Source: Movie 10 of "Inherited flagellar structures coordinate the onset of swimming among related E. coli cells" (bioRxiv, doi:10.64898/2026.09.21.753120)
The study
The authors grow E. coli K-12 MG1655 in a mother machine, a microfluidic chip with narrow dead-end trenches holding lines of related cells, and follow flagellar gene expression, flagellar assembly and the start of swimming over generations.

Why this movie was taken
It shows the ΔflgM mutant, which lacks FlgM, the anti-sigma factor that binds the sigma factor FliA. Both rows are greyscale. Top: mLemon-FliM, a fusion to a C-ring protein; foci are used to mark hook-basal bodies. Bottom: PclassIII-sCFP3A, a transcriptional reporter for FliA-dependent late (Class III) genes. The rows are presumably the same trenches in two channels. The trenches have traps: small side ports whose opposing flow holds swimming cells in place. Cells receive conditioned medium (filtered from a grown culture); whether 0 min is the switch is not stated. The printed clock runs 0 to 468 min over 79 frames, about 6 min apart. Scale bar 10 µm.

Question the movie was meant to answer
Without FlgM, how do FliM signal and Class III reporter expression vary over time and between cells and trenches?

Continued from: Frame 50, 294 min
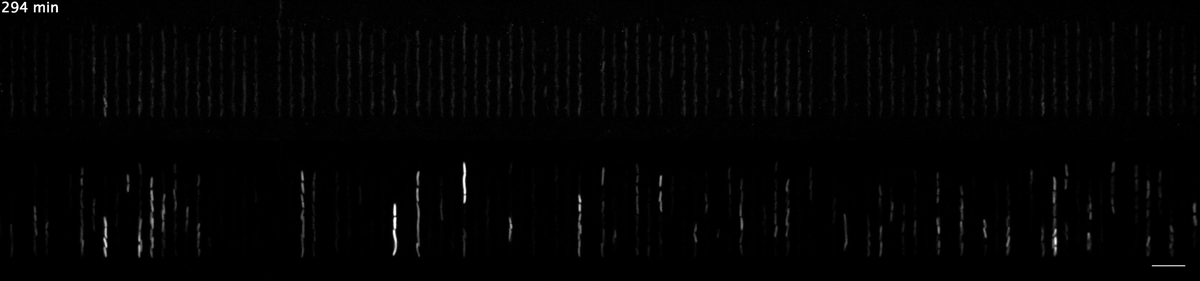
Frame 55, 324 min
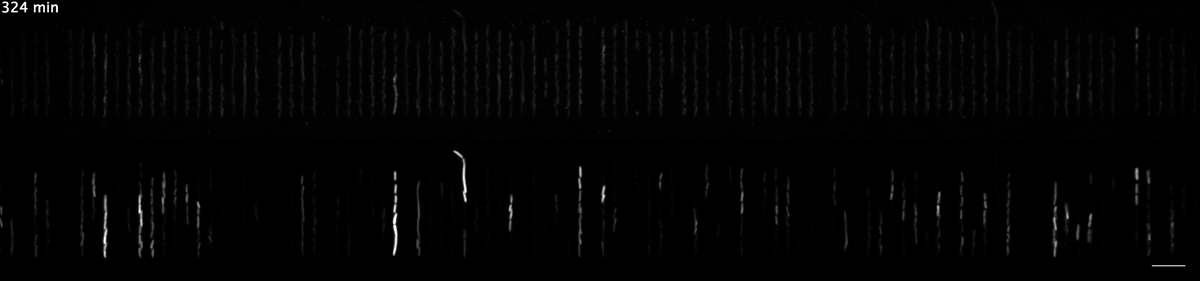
Class III expression is again following Class II within single cells, and in one trench the whole sequence runs from onset to departure. Its deep cells show strong mLemon-FliM from 300–306 min, and PclassIII-sCFP3A climbs close to saturation by 318, when the FliM-rich cells have shifted about 3 µm outward. By 324 the trench is dark in both channels. Growth cannot empty a closed end, so swimming thrust is plausible, though flow remains possible. In another trench, a mid-trench cell gains FliM by 312 and its reporter brightens by 318–324, supporting the same lag without FlgM.

The saturated closed-end family extends by about 60% and divides to roughly five or six cells without visible dimming, so synthesis probably keeps pace with dilution; one member also gains FliM.

Another saturated, FliM-poor long cell or chain bends into the channel at 306 and stays held through 324, so strong Class III output does not guarantee prompt escape. Its neighbours at other mouths still thin stepwise, and a reporter-dark cell also protrudes.

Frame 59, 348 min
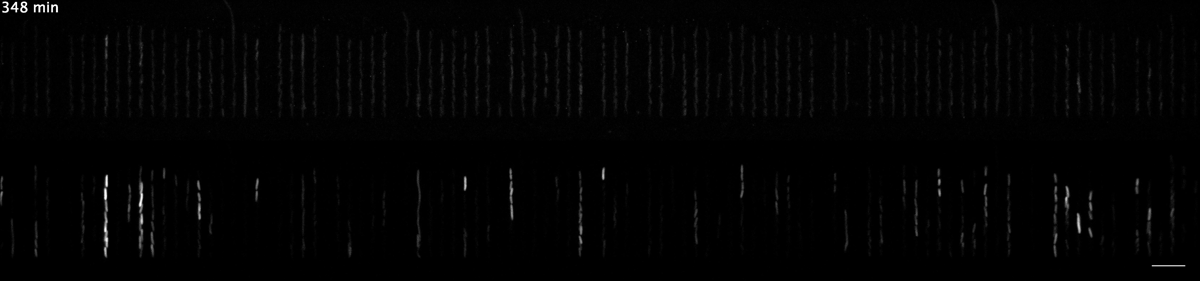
The saturated closed-end family, which had amplified in place for hours, now leaves. It fills its trench until 336 min; by 342 its outer cells are missing and a long PclassIII-sCFP3A-bright remnant lies mid-trench with roughly 6 µm dark behind it. mLemon-FliM moves with the remnant, and by 348 the trench is dark in both channels. Growth cannot vacate a closed end, so swimming thrust is plausible.

A reporter-dark column is also lost abruptly: its outer 19 µm or so clears between 336 and 342 min, leaving only a short stub at the closed end. Strong Class III output is therefore not required for sudden mass loss, and flow can probably strip whole columns too.

The chain bent into the channel loses its outer cells by 330, ending its long hold. Its remaining inner cell dims gradually, as dilution would predict if FliA activity is falling.

Cells that stay keep transcribing: one four-cell run lengthens by about 40% with little dimming, and another saturated family by about a third as its FliM rises. A FliM-rich cell climbs from moderate to near-saturated reporter, again showing Class III trailing Class II. Two reporter-dark cells protrude from other mouths, one throughout.

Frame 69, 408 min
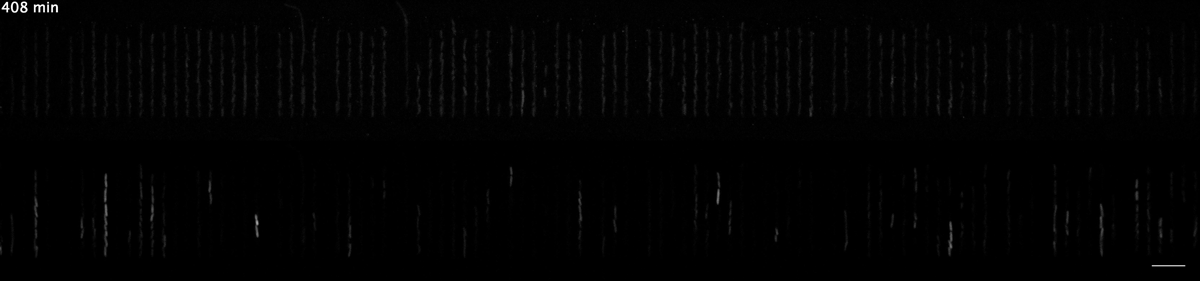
Class III activity is now winding down in families that stay in place, and trenches with clear PclassIII-sCFP3A fall from about 20 to fewer than 10 of roughly 100. The saturated family whose mLemon-FliM had been rising loses its brightest outer cells by 378 min. Its remaining relatives then dim to moderate by 408, still filling the trench, with a half-time of about 40 min, and FliM falls too. A family nearby fades faster still. Cells that have stopped growing lose half their reporter only in about 110 min, so bleaching or decay alone is too slow; dilution by growth after FliA supply drops explains most of the fade. Losing FlgM does not lock cells on.

Reporter-dark and faded columns also empty abruptly. One dark column loses its outer half by 366, one faded column does so by 390, and another dark column leaves its closed end by 384 and is gone by 390, so sudden exit is not confined to strong expressers and flow probably drives some of it.

New programmes still start. One deep cell emerges by 390 in a trench whose previous bright cell left at the mouth. Another switches on deep in its trench with clear FliM by 408. A saturated mid-trench cell is gone by 378 together with the cells ahead of it.

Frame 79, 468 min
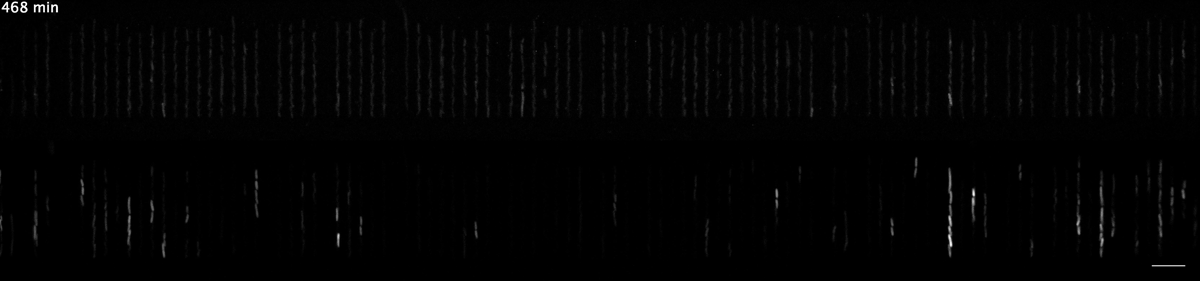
The cells end the movie still pulsing: after the low point near 408 min, trenches with clear PclassIII-sCFP3A rise again from fewer than 10 to about 20, mostly toward the two sides of the array, while the middle stays nearly silent. One closed-end family extends from about 10 to 27 µm, nearly tripling as it divides, yet its reporter brightens most in its deepest cells, where mLemon-FliM is strong by 468 min. Synthesis therefore outruns dilution, with Class II probably still supplying FliA.

In the adjacent trench, deep cells switch on by 420–426 with clear FliM and become bright in both channels by 438. At 444 the closed end is bared by a few µm, and by 450 the whole trench is empty, dim relatives included. Growth cannot expel the closed-end cell, so swimming is plausible, though flow remains possible. A nearby pair goes from dim to near-saturated by 438, with FliM rising first, thins to one cell by 450 and is gone by 462.

The long family that filled its trench at 408 fades in place, again fitting falling FliA activity plus dilution. Removing FlgM has thus not made Class III expression constant: onset, duration and cell retention still vary between lineages.

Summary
In *E. coli*, FlhDC switches on Class II genes, including *fliM* and *fliA*; FliA then drives Class III. FlgM normally restrains FliA until a hook-basal body is finished, a checkpoint these ΔflgM cells lack. At 0 min most lineages are nearly silent. PclassIII-sCFP3A rises mainly after about 18 min; by 96–108 min roughly 40 of 100 trenches hold clearly on-state cells, which divide into similarly bright daughters. mLemon-FliM often brightens in the same cells, usually just before or with the reporter, so FliA supply probably still gates Class III. From about 42 min, strong expressers move or leave abruptly. Some lineages thin stepwise at the mouth, as growth predicts; others move as columns, baring closed ends at 42, 180, 270, 342 and 444 min. One column slid out at 42 min and was back by 48 while its neighbours stayed still. Swimming is plausible, but reporter-dark columns also empty abruptly from about 340 min, so flow must act too. Families that stay can fade in place, notably 348–408 min, faster than non-growing cells do, as dilution after falling FliA activity predicts. Few trenches are on near 408 min; by 468 new programmes bring the count back to about 20.

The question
The movie answers partly. Losing FlgM does not make Class III expression uniform or permanent: clearly on trenches number one or two at 0 min, about 40 at 108–180, fewer than 10 at 408 and about 20 at 468, with on and off trenches side by side throughout. FliM also varies and often rises with or before the reporter, but their balance differs between cells: at 180–210 min a saturated reporter persists as FliM weakens. The movie cannot establish pulse frequency, reporter-to-FliM ratio or hook-basal body number, because the display saturates, FliM is faint and bright cells leave, biasing who remains. In the study's separate movie of FliM and the Class III reporter without the deletion, Class III is almost silent for hours, so the mutant looks derepressed; unknown display scaling prevents a measured comparison. Swimming is never directly shown here.

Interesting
First, removing FlgM seems to shorten the wait between Class II and III, not abolish the order. Across 66 ΔflgM trenches, FliM and reporter levels match best with the reporter about 6 min later, and in closed-end cells the two typically appear within one or two frames of each other. In one lineage of the undeleted strain, FliM climbs from about 264 min and is near its maximum by 336, but the reporter stays dark until about 372. FliA accumulation, sCFP3A maturation and reporter stability could explain the remaining lag. I am moderately confident in the order, less in the cause. Aligning single-cell traces from both strains at FliM onset, with a fast-maturing, destabilised reporter, would test it.

Second, whole columns leave closed ends, sometimes carrying dim relatives. Up to 282 min, all sixteen abrupt losses of 8 µm or more in the well-imaged trenches involved reporter-bright columns, mostly FliM-rich; later, about half involved dim or dark ones. The study reports that non-motile ΔfliC cells showed no such movement or exits, which favours thrust for the early events. A few motile cells might drag or push their neighbours out, which would confound single-cell escape as a measure of motility. Fast imaging with labelled filaments, and a ΔmotA ΔflgM control under the same flow, would separate thrust from flow.

Third, activation spreads across the array early, collapses by about 400 min and partly recovers. Conditioned medium may raise activation probability transiently, but selective departure and bleaching could contribute. In the study's other ΔflgM movie, with a different Class III reporter, most trenches that keep cells stay on for many hours, so the collapse may not be general. I am fairly unsure. Constant fresh medium, repeated medium switches and a non-motile strain that keeps its on-state cells would distinguish these.

